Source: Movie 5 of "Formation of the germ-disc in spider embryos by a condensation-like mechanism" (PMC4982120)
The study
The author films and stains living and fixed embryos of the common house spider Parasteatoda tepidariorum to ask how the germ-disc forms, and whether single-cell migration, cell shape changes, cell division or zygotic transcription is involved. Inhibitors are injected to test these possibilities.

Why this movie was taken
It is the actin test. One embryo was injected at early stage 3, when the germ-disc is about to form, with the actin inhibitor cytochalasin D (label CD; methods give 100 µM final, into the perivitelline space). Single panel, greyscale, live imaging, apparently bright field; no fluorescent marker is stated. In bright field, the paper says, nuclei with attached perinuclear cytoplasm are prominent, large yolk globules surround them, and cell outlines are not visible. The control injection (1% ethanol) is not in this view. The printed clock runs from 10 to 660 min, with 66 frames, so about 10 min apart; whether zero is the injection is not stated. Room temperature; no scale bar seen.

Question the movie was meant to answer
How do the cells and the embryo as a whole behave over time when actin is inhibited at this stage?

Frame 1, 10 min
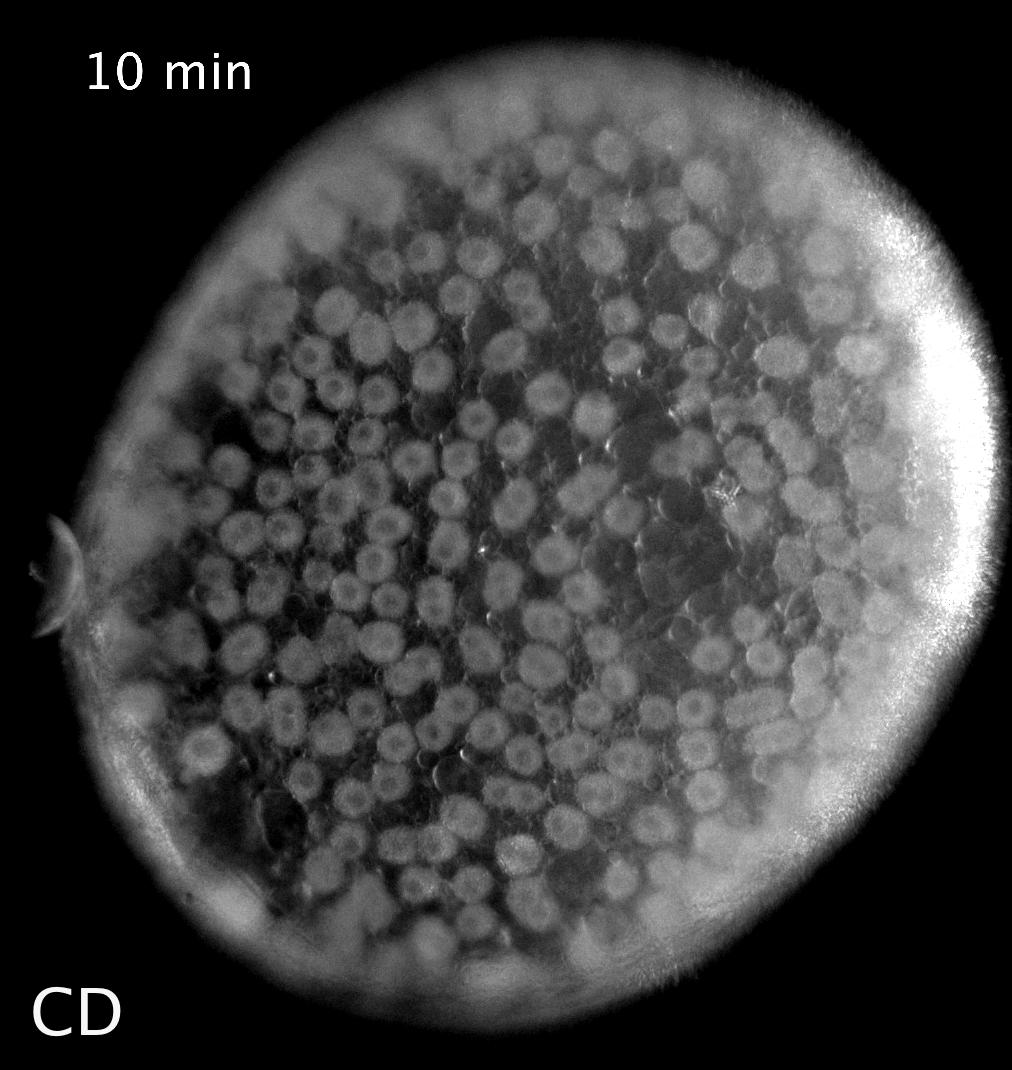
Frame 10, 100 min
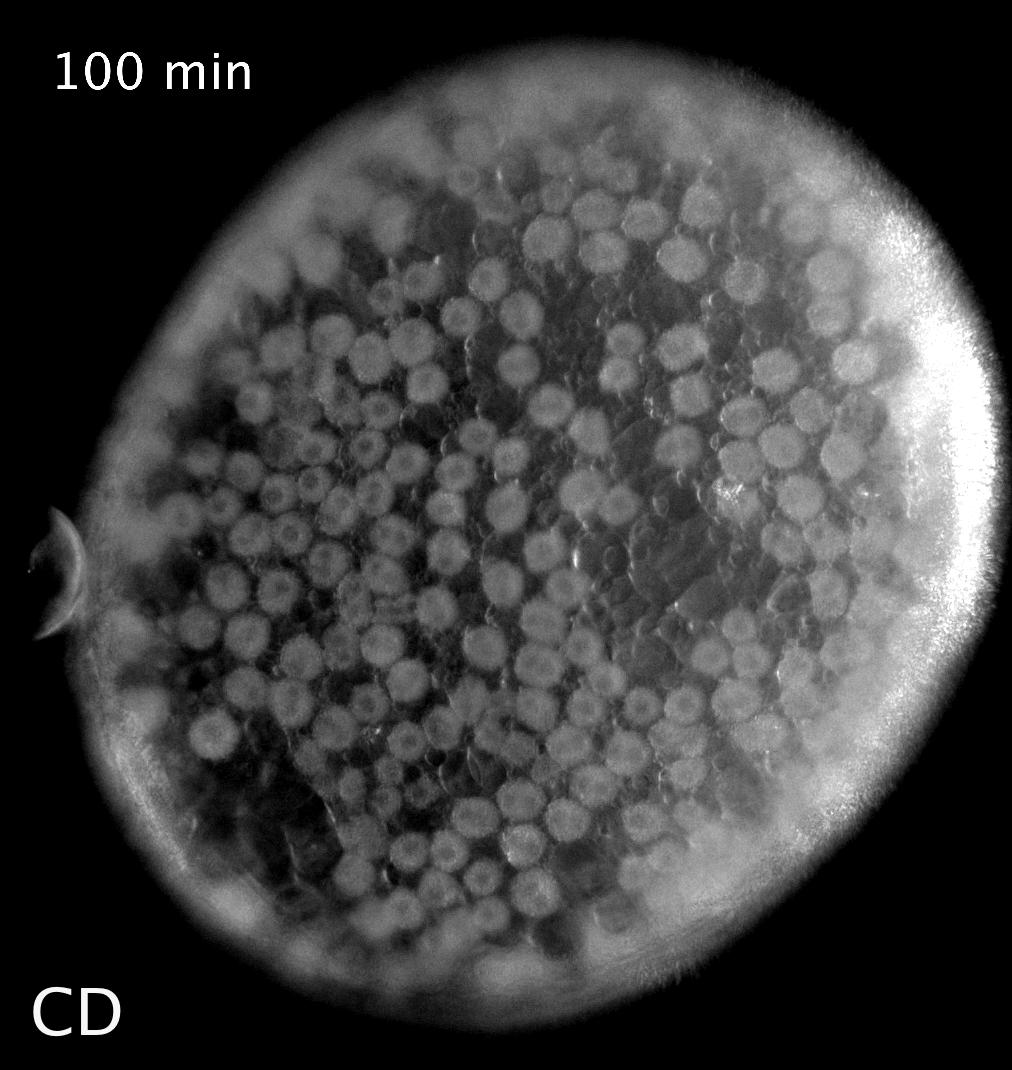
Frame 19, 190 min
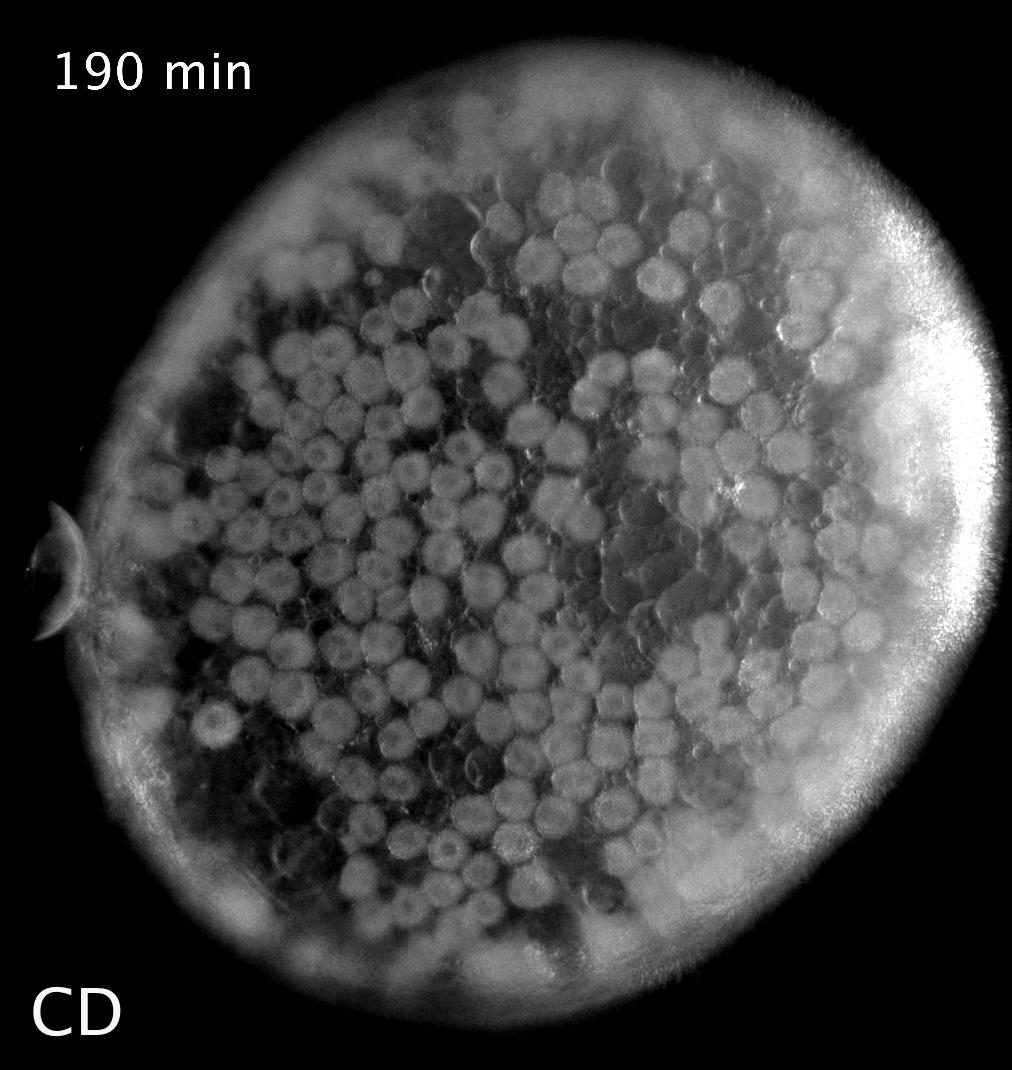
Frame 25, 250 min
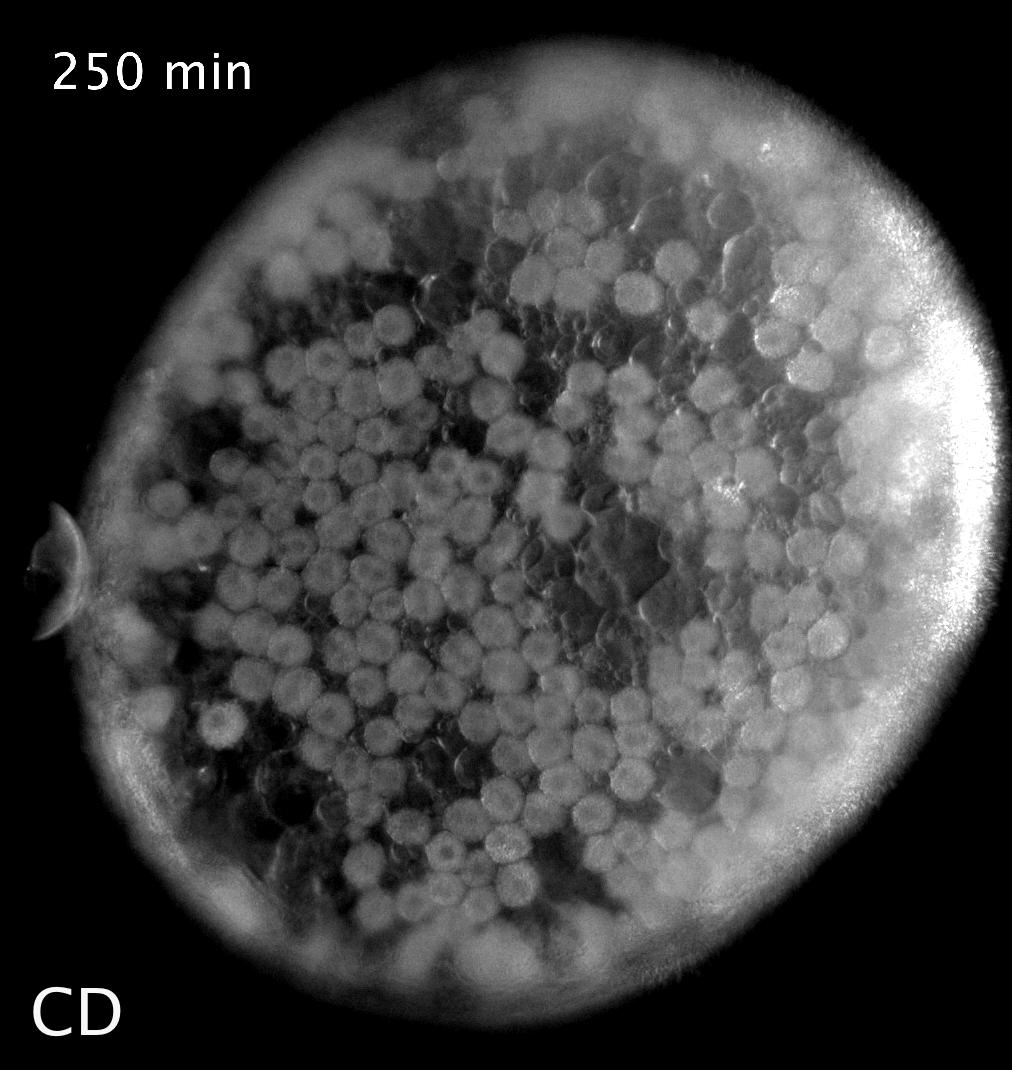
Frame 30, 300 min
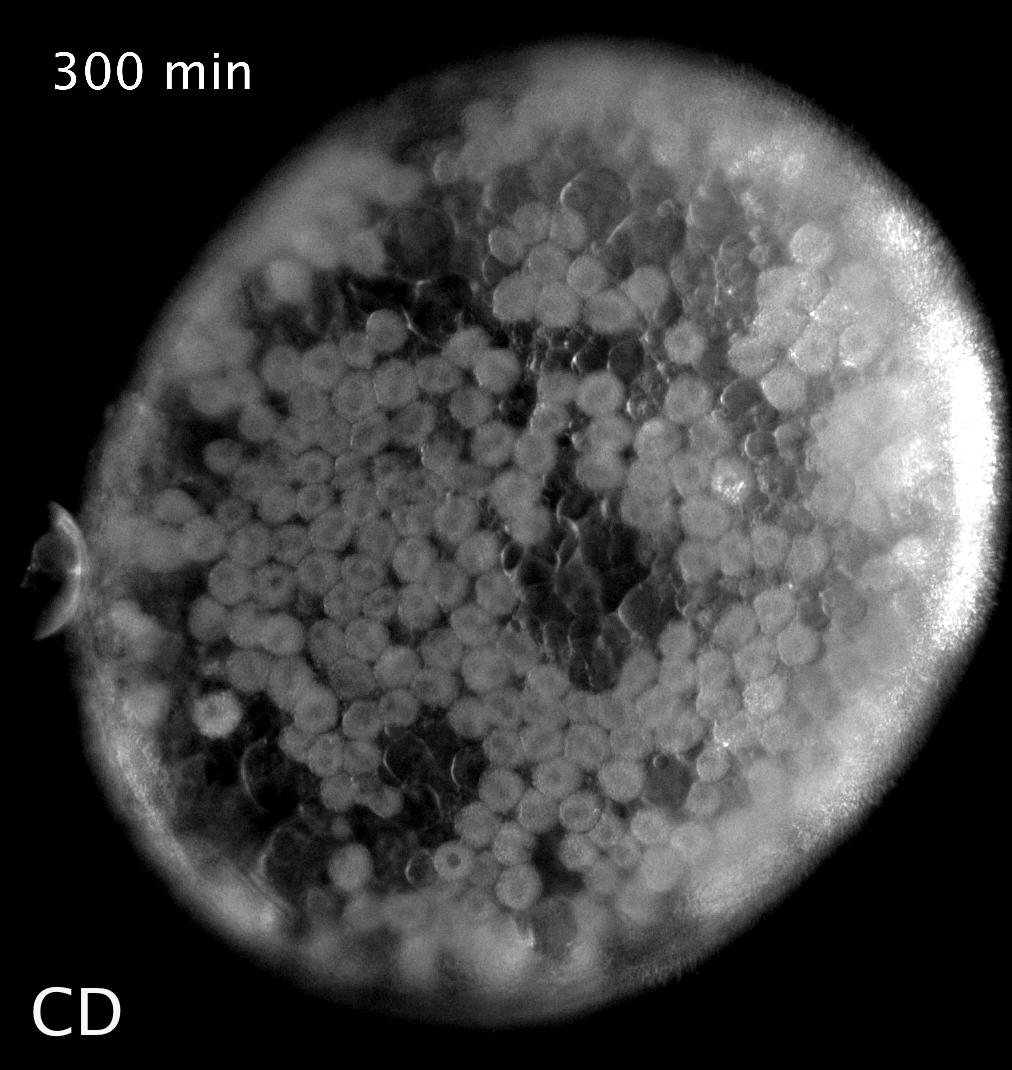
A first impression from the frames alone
Islands split, daughters slide back together, and two nuclear centres often become one. Frames: islands become two smaller bodies or two-lobed, then share one outline with two centres and round up within a few tens of minutes. Established knowledge: losing contractile-ring actin lets furrows regress and gives binucleate cells. What standard furrow regression does not predict is that the paired centres often then look single. Inference: nuclei may stack, sit too close to resolve, fuse, or enter mitosis on a shared spindle.

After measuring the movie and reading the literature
Blocked cells split, rejoin, often stay two-centred
In one actin-inhibited spider embryo, cell bodies begin to divide and slip back together, and six of ten followed still showed two centres hours later; whether the other four truly became one cannot be told from this movie.

What cannot be settled comes first: this movie has no DNA or membrane marker, no depth series and no matching control, so whether two nuclei ever truly become one is untested.

When an animal cell divides, an actin ring pinches it in two. Here actin was inhibited in one spider embryo about to form its germ-disc. Each bright island is cytoplasm around a darker centre, taken to be the nucleus.

The first half of the observation is right. In six islands I could follow one body lengthening, becoming two, and returning to one outline, within about an hour or somewhat more (A-E; s5). No jump or splice explains it. Across all islands detected in one region, with no hand picking, the two-centred share of readable islands rose from 3 of 38 at 20 min to 11 of 29 at 290 min. Island number stayed flat, while in untreated Movie 1 it rose, although convergence of cells adds to that rise.

The second half is right as appearance only. Of ten islands followed, six still read two centres in most frames at 250-340 min, including all five of those ten whose split I watched; four read mostly one. After 350 min none of the ten read two in most frames. But single-centred controls lost their centres then too, and my counter found at most 8 of 28 artificial pairs, so a reading of one proves little. Island A lost and regained its pair. Against simple loss of sight, five of nine pairs drew closer, and G and E ended with one sharp round centre. An area test for fusion was uninformative.

The best explanation is ordinary failure of cytokinesis giving binucleate cells, 85-90%. That cause is inferred, mostly from the source paper, which says that cytokinesis did not occur after cytochalasin D and that cells held two or more nuclei, citing this movie and showing a still from it. It also shows an untreated extra-embryonic island that divides and fuses again, leaving two nuclei in one cell, and a normal stage 3 division for contrast. Human-cell studies report the same general outcome and varied later divisions.

Left as new is small: the timing of split and rejoin under the drug, and six of ten pairs lasting for hours. Union of sister nuclei remains possible in G and E, at about 8%. A live nuclear marker from 100 to 400 min, with a depth series, would decide it.

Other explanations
1. Sister nuclei unite by fusion of envelopes: about 5%. For: G and E; shrinking separation in 5 of 9 pairs. Against: 6 of 10 pairs persist. The area test is uninformative: E gave one usable value (148 px), G five (114-133), controls 106-163, and many frames failed. 2. Joint mitosis on one spindle: about 5-10% for some. For: centres enlarge before division (D, s1). Against: G stays single and compact for some 18 frames, which no single mitosis here lasts; no named pair could be followed through a second division. 3. Real approach of two nuclei that stay separate, too close to resolve: about 20%, compatible with the best explanation. For: shrinking separation. Not separable from stacking in one focal plane. 4. Complete daughters that overlap: about 10%. For: no membrane marker. Against: one smooth outline, flat island count, the paper's text. 5. Drift, splice or tracking error making the split-rejoin: under 3%. 6. Mis-picked cases: G, H, I, K, the four that look single, are also ones whose split I did not follow clearly, so some may not be rejoined pairs.

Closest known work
Nearest, opened: PMC4982120, the source. Same movie and same multinucleate result; same 'divide, then fuse again' sequence, though in untreated extra-embryonic cells. Left as new: only the timing of split and rejoin under the drug and the fate counts (6 of 10 still double at 250-340 min), a small addition. PMC5438690 (opened at keywords): tumour spheroids, anaphase proceeds, cytokinesis fails, binucleate cells; other system and cause. PMC6721694 (opened at keywords): polyploid human cells from failed cytokinesis later divide in two or more ways; bears on the shared-spindle idea. PMC7876547 and PMC10171196: search results only, not opened.

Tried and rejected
My first draft said that separation does not shrink; the slopes show shrinkage in 5 of 9 pairs, so that is withdrawn. It also relied on nine of ten islands reading two early; the islands were picked by eye as paired, so that was circular and is dropped. 'One' readings are no longer used as evidence, since the counter found at most 8 of 28 artificial pairs. Dark-area size as a ploidy proxy failed. N2ctl was mis-seeded and dropped. Pairs could not be followed past about frame 45. Eight searches found no paper on sister-nucleus union in cytochalasin-treated spider embryos; seven searches are listed in those calls and they match titles and abstracts only.

